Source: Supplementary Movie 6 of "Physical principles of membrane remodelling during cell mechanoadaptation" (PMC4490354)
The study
The authors change the spreading area of adherent cells (with a stretchable substrate) or their volume (with medium osmolarity), film the plasma membrane, and ask how it adapts.

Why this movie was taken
It compares an untreated cell (top, "control") with an ATP-depleted one (bottom, "ATP depletion"; deoxyglucose plus sodium azide). Both are mouse embryonic fibroblasts on a fibronectin-coated silicone (PDMS) sheet, transfected with pEYFP-mem, a fluorescent membrane marker (shown in grey). Each cell goes through two consecutive rounds of 6% equibiaxial strain held for 3 min and then released; a printed label gives the state ("relaxed" when not stretched). Insets enlarge the white square (about 10 × 10 µm). The printed clock runs from 1 to 16 min. Scale bar 20 µm. The movie is not corrected for photobleaching, and cells are re-centred and refocused after each stretch or release, which adds some dimming.

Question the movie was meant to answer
Does ATP depletion change how the cell membrane responds to stretch and its release, and in what way, over two cycles?

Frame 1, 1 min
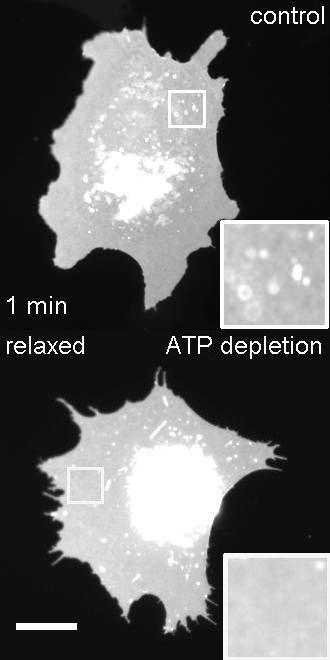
The plasma membrane of two spread mouse fibroblasts is at rest on fibronectin, before the first stretch. EYFP-mem is a lipid-anchored marker, so it lights the whole cell surface and also internal membranes, seen as the overexposed mass near the nucleus (probably Golgi and recycling endosomes) and scattered puncta.

A lipid bilayer can stretch only a few percent before it tears, so a 6% equibiaxial strain, which adds about 12% area to the sheet, should draw on stored membrane such as small folds, or on membrane added from inside. Release then leaves a surplus that must be folded, internalised or flattened back into the surface. Depleting ATP tests which of these steps need energy, since actin remodelling and vesicle traffic depend on it, whereas simple buckling need not.

The control membrane is even between puncta, and its inset already holds dots and small rings, probably endosomes, which must not be mistaken later for stretch-induced structures. The ATP-depleted cell has a nearly blank inset, a spiky margin and several rod-like or branched bright structures, perhaps membrane tubules that failed to pinch off. With one cell per condition, these differences could also be ordinary variation. Neither cell yet shows a strain response.

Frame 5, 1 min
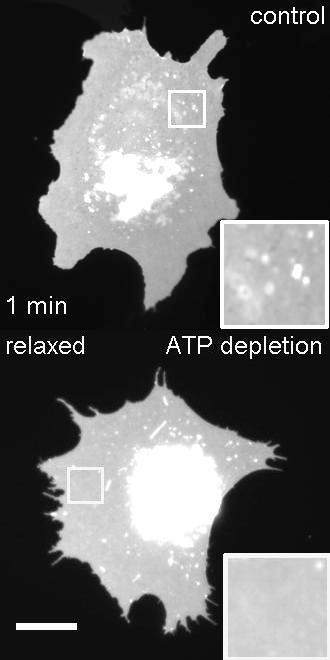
Both cells are still at rest, and neither surface has been remodelled: the outlines hold and no new membrane structures appear, so this stretch serves as the unstrained baseline.

In the control, the internal compartments are mildly active. Within the inset, one small vesicle shifts by roughly half a micrometre while the bright pair beside it stays put, so the whole cell has not simply moved. This is probably endosomes being jostled or carried along the cytoskeleton. The ring-shaped compartments grow fainter, more likely by drifting out of the focal plane than by fusing with the surface, since one partly sharpens again.

In the ATP-depleted cell, the rods, puncta and marginal spikes keep their positions. That stillness fits stalled motors and actin turnover, but the interval is short and its inset holds almost nothing to follow, so it is only suggestive. The rods clearly predate any strain.

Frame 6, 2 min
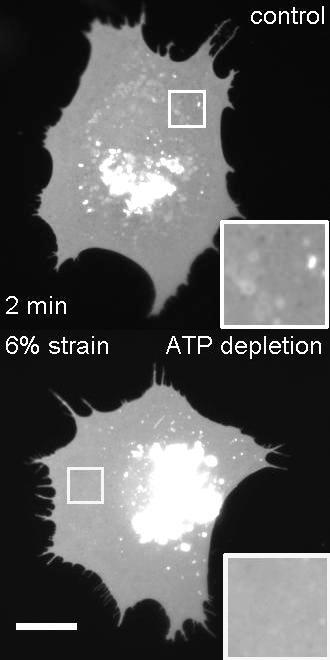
The substrate is now holding both cells at 6% strain, and both follow it without tearing, but only where they are anchored. Their adhered tips move outward, while the free edge between them is drawn into smoother, deeper arcs. Each footprint therefore grows by only 4–5%, well short of the sheet's 12%. Thin fibres now span the gaps at the tips: the control's blunt upper protrusion is reduced to a few strands, and the ATP-depleted cell's marginal spikes are longer and more distinct. Membrane tension has probably risen, and the yielding edges spare the cell part of the extra area. Because the ATP-depleted cell does this too, the initial response looks largely passive; any folds that supply the rest are too fine to see here.

Neither inset gains new structures. EYFP-mem is dimmer over both cells, which would fit unfolding membrane, but bleaching and refocusing could also explain it. In the ATP-depleted cell, the rod beside the inset is no longer visible and the upper one is faint. They may have flattened into the surface if they were connected to it, but a focus change is equally possible.

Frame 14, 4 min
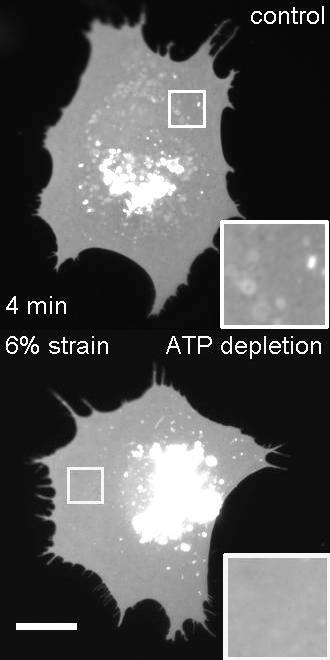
The ATP-depleted cell holds its stretched shape for most of the strain period, so its visible adjustment was essentially complete by the first strained images. Its concave free edges, adhered tips and thin strands keep their positions, and its footprint stays constant to within a fraction of a percent, with no slow retraction, spreading or new folds. Adhesions and cortex are probably bearing a steady load without needing normal ATP, though membrane tension could still be relaxing through lipid flow or slow exocytosis, which this marker's images would not reveal. The inset stays almost blank. The upper rod persists faintly, which weakens the earlier idea that strain flattened it into the surface.

The control shows the same steady shape, but on thinner evidence: its part of the film repeats a few images here, with the first strained one returning several times. Those distinct images agree closely. The ring-shaped compartments and the bright pair sit at the same places in all of them, as expected of existing endosomes, and no new membrane structure appears. How such compartments move or change over these two minutes cannot be read from them.

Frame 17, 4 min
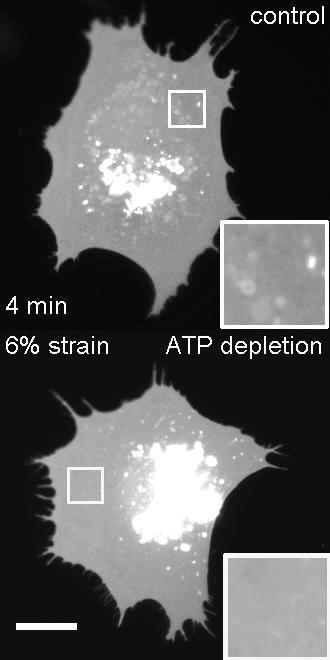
Nothing new happens to either membrane as the first 6% strain ends, but little new is shown. The control's images here repeat earlier strained ones, and the ATP-depleted cell's last images are copies of one another. They confirm the state reached earlier: adhered tips, concave free edges and thin strands in place, with or without normal ATP. They cannot show whether the adhesions slipped, endosomes moved or membrane was slowly added in the last half minute or so.

Within the control inset, the ring-shaped compartments and bright pair are still the only clear structures. There is no sign in the strain period that these larger endosomes are used up to supply surface area, though smaller vesicles fusing below the resolution limit would go unseen. The ATP-depleted cell's upper rod remains, and its inset is still smooth.

This is the strained reference for the release: bright spots or patches that appear in these smooth regions afterwards, at places now empty, would be good candidates for folded surplus membrane rather than endosomes already there.

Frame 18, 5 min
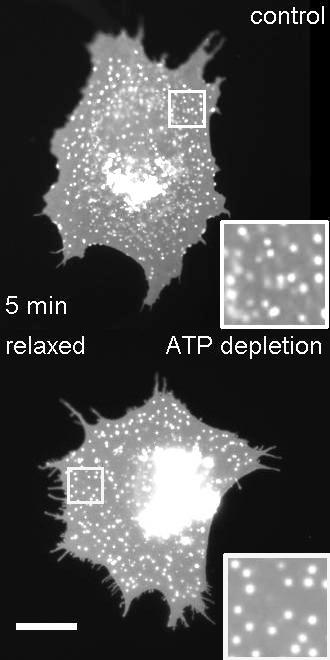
Both fibroblasts are now storing surplus membrane as discrete folds. As the sheet recoils, each outline shrinks by about 14% and ends roughly 10% smaller than before the stretch, probably because the free edges had drawn in under strain. Bright spots about 1 µm or less across appear over nearly the whole spread area, and short projections roughen parts of the margins. EYFP-mem brightens where membrane is stacked in depth, so each spot is probably a small bud or tubule folded out of the flat sheet. This movie cannot show its direction; in human skin fibroblasts most such spots are buds about 100 nm wide that bulge outward from the upper surface, where only medium resists them (PMC10569792).

The ATP-depleted cell gives the clearest evidence: its blank inset now holds about sixteen similar, scattered spots. Their prompt appearance without normal ATP argues for passive buckling under compression rather than endocytosis or actin-driven folding. Their wide spread suggests excess is stored locally instead of flowing to one place. The control inset fills comparably, though new spots there mix with older endosomes. Fold formation thus needs little ATP; whether removal does is still open.

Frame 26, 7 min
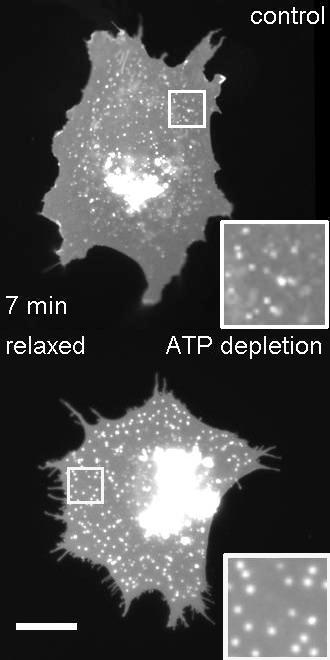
The control cell has begun to reabsorb its stored membrane, while the ATP-depleted cell does not. In the control, most new buds fade gradually where they sit. About two minutes after release roughly two fifths of the bright ones in the outer sheet have dimmed below notice, with the lower rim clearing first; many buds remain, including well over a dozen spots in the inset, some probably the older endosomes. In the ATP-depleted cell almost every bud keeps its position and its contrast against the surrounding membrane, so bleaching is a poor explanation for the control's loss. This answers the question left open at release: folding needs little ATP, but clearing the folds in a relaxed cell probably needs much more.

As its buds fade, the control also fills in gaps along its margin, broadens its lower tip and forms bright, ruffle-like edges, regaining about 3% in area, whereas the depleted cell's outline and spikes stay fixed. Actin-driven protrusion may raise tension and draw the folds flat. Actin may also act at each bud: in related fibroblasts, Arp2/3-driven actin polymerisation at the bud flattens it (PMC10569792). Fading in place, without visible inward movement, favours return to the surface over endocytosis but does not exclude small-vesicle uptake.

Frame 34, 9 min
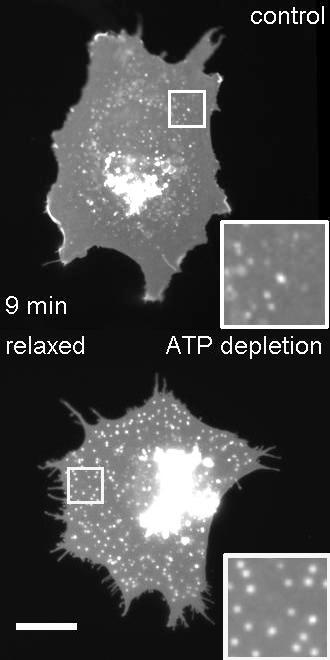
The control cell keeps clearing its stored membrane, while the ATP-depleted cell stays locked in the folded state. In the control, more small buds fade where they sit, most obviously in the upper and right parts of the inset, at different times for different buds. This suggests that each is resolved locally. By now about two thirds of the bright spots that release produced in the outer sheet have gone. One bright inset spot, about a dozen dimmer ones and a faint ring remain, a mixture of older endosomes and slow buds; a slight focus change may exaggerate the late loss.

The control's margin is also more active: bright crescents strengthen at the lower corners and flank, and a thin curved line extends inward from the flank. These are probably actin-driven ruffles, which could take up some surplus membrane because the outline barely advances.

The depleted cell's buds and spikes hold position, so about four minutes after release its buds have neither flattened nor been visibly internalised.

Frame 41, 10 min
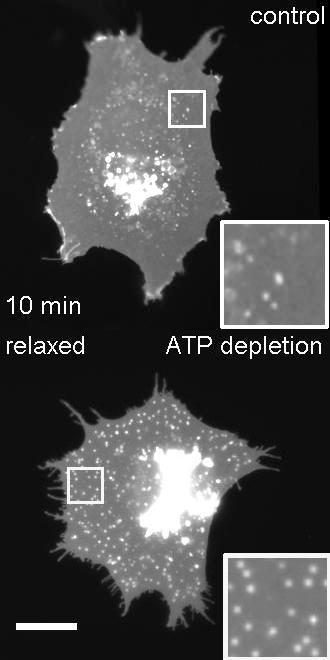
The control cell has cleared most of its buds but not all. In the outer sheet the spot count has fallen by roughly half since release, and the bright ones by nearly three quarters, yet it is still about double that seen under strain; many spots also remain around the perinuclear cluster. A few more dim spots fade from the inset, but the bright central spot, the smaller compact ones below it and the patchy upper-left group persist. Some survivors are endosomes and others may be slow buds; persistence alone cannot separate them.

The margin is now the most active place. The curved membrane line beside the control's lower tip disappears within about half a minute. The left-flank crescent thins and straightens as small points emerge along it, and a new line appears inside the lower-left corner. This turnover suits actin-driven ruffles that rise and collapse, so each can hold surplus membrane only briefly; my earlier suggestion that they store it should be weakened accordingly.

The ATP-depleted cell's buds and spikes all keep their places, about five minutes after release. Its folds seem stable without an energy supply, so flattening is probably not a spontaneous relaxation on this timescale.

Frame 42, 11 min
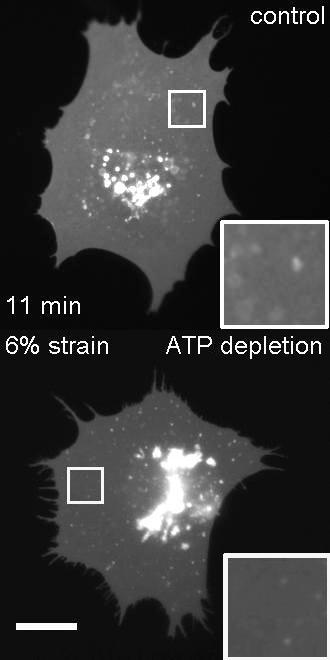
The second stretch has pulled most of the stored membrane flat in both cells, so most buds were still continuous with the surface rather than sealed off as vesicles. In the ATP-depleted cell, whose buds had all persisted, the inset drops from about sixteen to three faint spots, and the rest of the sheet clears similarly. Clearing is not total: about twice as many spots remain in its outer sheet as under the first strain. Refocusing and dimming may distort the exact numbers, but the perinuclear compartments and some scattered puncta stay distinct. Flattening thus needs little ATP when external tension supplies the force; what ATP depletion blocks is clearing the folds while the cell is relaxed.

The control had a smaller visible reserve left, and it opens too: spots that had outlasted five minutes of recovery vanish at once, returning its outer sheet nearly to the count seen under the first strain. In its inset one bright spot and faint rings persist, so these are probably endosomes, while the compact spots below the bright one are gone and were probably slow buds. Its marginal ruffles vanish and the free edges become smooth arcs between adhered tips, so tension probably flattened them or halted protrusion.

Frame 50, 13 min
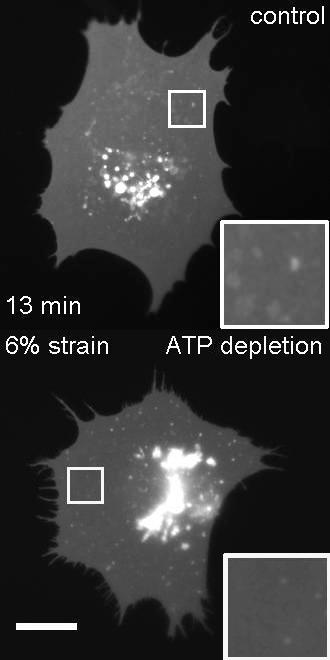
Both cells are carrying the second 6% strain without further visible remodelling of their surface. The adhered tips and smooth concave edges keep their positions, and the control's ruffles do not return in about two minutes, which fits sustained tension opposing protrusion.

The ATP-depleted cell's few remaining inset spots neither fade nor move. Its unfolding was therefore essentially finished by the first strained images, as expected of a fast mechanical response. The survivors are probably sealed vesicles or folds that this tension cannot open.

In the control, the bright inset spot persists while faint rings around it sharpen and blur in place, probably endosomes crossing the focal plane. The compact spots that the stretch removed do not come back as the rings pass through focus, which supports reading them as buds pulled flat. Some puncta beside the perinuclear cluster shift or become elongated, suggesting continuing endosome traffic; the depleted cell's puncta hold still, consistent with stalled transport.

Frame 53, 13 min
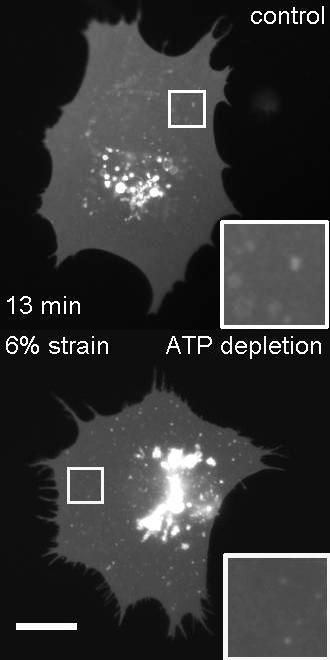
Both cells are still bearing the second 6% strain, and neither surface is visibly remodelled. The adhered tips, concave free edges and thin spikes hold their positions, and the control shows no new ruffles, so adhesions and cortex appear to carry the load steadily with or without normal ATP.

In the ATP-depleted cell, the few surviving inset spots and the scattered puncta elsewhere stay in place and become slightly crisper. Continued tension is therefore not opening them further, which supports a stable remnant, either sealed vesicles or folds too resistant to unfold. Their modest brightening is probably focus, not fresh folding.

The control's faint inset rings also sharpen where they were, including some low in the inset, and ring-shaped compartments beside the perinuclear cluster become clearer. These are probably endosomes drifting through focus. They are rings rather than the compact spots lost at the start of this stretch, and those are still absent.

These positions give the reference for the second release: new spots elsewhere would mark newly folded membrane.

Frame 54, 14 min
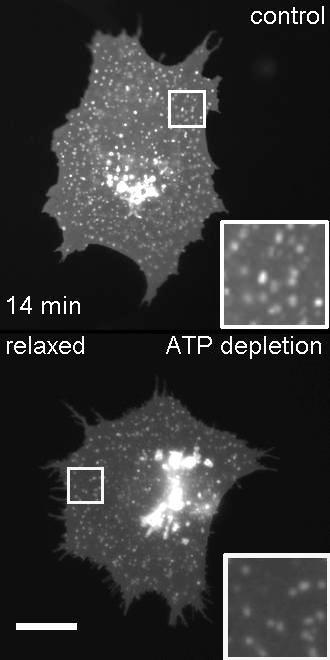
Both cells have folded surplus membrane into buds again, so bud formation is repeatable and still needs little ATP. As the sheet recoils and the outlines shrink, EYFP-mem spots fill regions that were smooth under strain. The control inset goes from one clear spot and faint rings to nearly twenty compact spots, and the ATP-depleted inset from a few to about a dozen. Such abundance within one step is hard to explain by endosomes drifting into focus.

In the depleted cell, membrane pulled flat by the second stretch has folded again in similar numbers but mostly at new places: only about two fifths of the old bud positions are reoccupied, against roughly one in six by chance, while over 80% had stayed put between the stretches. Folding sites are therefore largely chosen afresh.

The control had cleared most of its buds, and the stretch flattened most of the rest, yet it produces a full new set, somewhat more numerous than the first. Clearing therefore reset its surface without exhausting its capacity to supply area during stretch, probably from folds too small to resolve or from vesicle fusion. Marker level and focus prevent comparing stored area. Whether the control clears them again is the next test.

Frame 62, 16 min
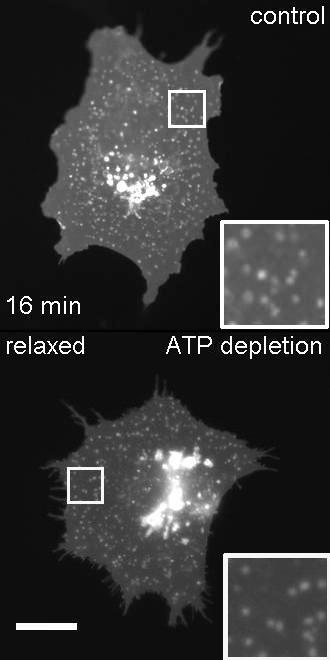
The control cell is clearing its buds a second time, while the ATP-depleted cell again keeps its own, so the difference between them repeats. Over roughly two minutes many control buds dim where they sit, gradually and at different times, while the membrane between them stays about as bright, which argues against bleaching as the cause. Clearing is incomplete: the inset still holds well over a dozen spots, mostly fainter, much as at this stage of the first cycle.

The loss is most obvious in the control's upper part and outer rim, where the margin also fills in and smooths and a bright ruffle-like crescent forms at the lower flank. Renewed actin-driven protrusion may help flatten nearby buds, though timing alone cannot show cause, and local cortical remodelling or small-vesicle uptake remain possible.

The depleted cell's buds, spikes and outline all hold still. In these two cells, then, folding on release appears passive, whereas clearing folds without an external stretch appears to need ATP.

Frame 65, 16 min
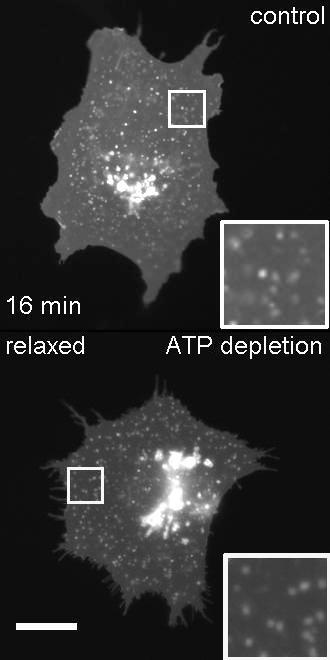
The control cell is still clearing its second set of buds, slowly, while the ATP-depleted cell keeps its own. In the upper part and left side of the control sheet, buds continue the gradual dimming in place that began after release. Dimming looks faster in the sheet below and beside the perinuclear cluster, but the tubules beneath the cluster blur at the same moment, and buds there had shown no net dimming before. That late loss is therefore probably mostly a focus change. The inset's spots dim too, yet about as many remain as a minute ago, with the central one brightest.

Protrusion continues at the control's margin: a new bright crescent forms along the upper left flank as the lower one thins. Because the apparent loss in the lower right is uncertain, it cannot decide whether nearby protrusion helps flatten buds or each bud is cleared by cortical actin beneath it. Work on related fibroblasts favours the local process (PMC10569792).

The ATP-depleted cell's buds and spikes still hold their places and brightness, with over nine in ten bud positions kept since the second release. Across both cycles, then, ATP depletion spares folding but prevents visible recovery in the relaxed cell.

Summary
The fibroblast membrane adapts to area change by drawing on reserves during stretch and folding the surplus on release. At rest (1 min) both surfaces are smooth between existing puncta. Under 6% strain (2–4 min) both cells stretch without tearing and gain no new spots; their free edges draw in, so the footprint grows only 4–5%. The reserve is probably folds too fine to resolve, perhaps with added vesicle membrane.

On release (5 min) both outlines shrink by about 14% and both cells fill with small EYFP-mem spots, probably membrane buds. The control's spots fade in place; by 10 min the outer sheet has lost nearly three quarters of the bright ones, while the margin ruffles and regains 4–5% in area. The ATP-depleted cell keeps its spots and outline. The second stretch (11–13 min) flattens most of the remaining spots in both cells and abolishes the control's ruffles. Release at 14 min makes new spots in both, and by 16 min the control is clearing them again. Tension and compression thus appear to drive fast, passive unfolding and folding, followed by slower, energy-dependent recovery.

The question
Yes: ATP depletion spares the immediate response but blocks recovery. In both cycles, buds form on release with or without normal ATP (5 and 14 min). The control then clears most of them over five minutes in the first cycle and some in the shorter second one (7–10 and 16 min), while the depleted cell's persist (9, 10 and 16 min). Restretching flattens most of them (11–13 min), so most were still continuous with the surface and did not need normal ATP to unfold under external tension.

The movie answers clearly for these two cells, but only partly in general: there is one cell per condition, the second recovery lasts about two minutes, and the control's first strain period repeats a few images. Another untreated cell in the same study's Supplementary Movie 3 clears its buds almost fully and re-spreads after 6% strain, which supports the control's behaviour. This movie does not show how clearing works; reabsorption and small-vesicle uptake both remain possible.

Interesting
1. The depleted cell's buds form mostly at new places on the second release: about two fifths of the old positions are reoccupied, against roughly one in six by chance, although over 80% had stayed put between stretches. Folding sites seem to be chosen largely afresh, perhaps wherever membrane–cortex attachment is weak at that moment. I am fairly sure of the rearrangement, less so of the cause. Tracking buds against substrate beads, with a cortex-linker label, would test it.

2. The control's buds fade individually, at different times and without visible travel. This suggests local cortical remodelling at each bud. In later work on stretched fibroblasts, actin gathers at the buds, which mostly bulge outward, and blocking Arp2/3 slows their loss (PMC10569792). ATP depletion could block this step, though it stops much else too. Imaging actin with EYFP-mem, and adding a membrane-impermeant quencher (which should dim only surface-connected buds), would separate flattening from uptake here.

3. The control's margin forms ruffle-like crescents and re-spreads after release (7–10 min, again at 16), but ruffles are absent under the second strain (11–13 min). The ATP-depleted cell does neither. Low tension may permit actin protrusion, and the regained area may take up part of the surplus membrane. I am moderately confident of the association and less so of the cause. Tether-pulling to measure tension, with Rac or Arp2/3 inhibition, would test it.

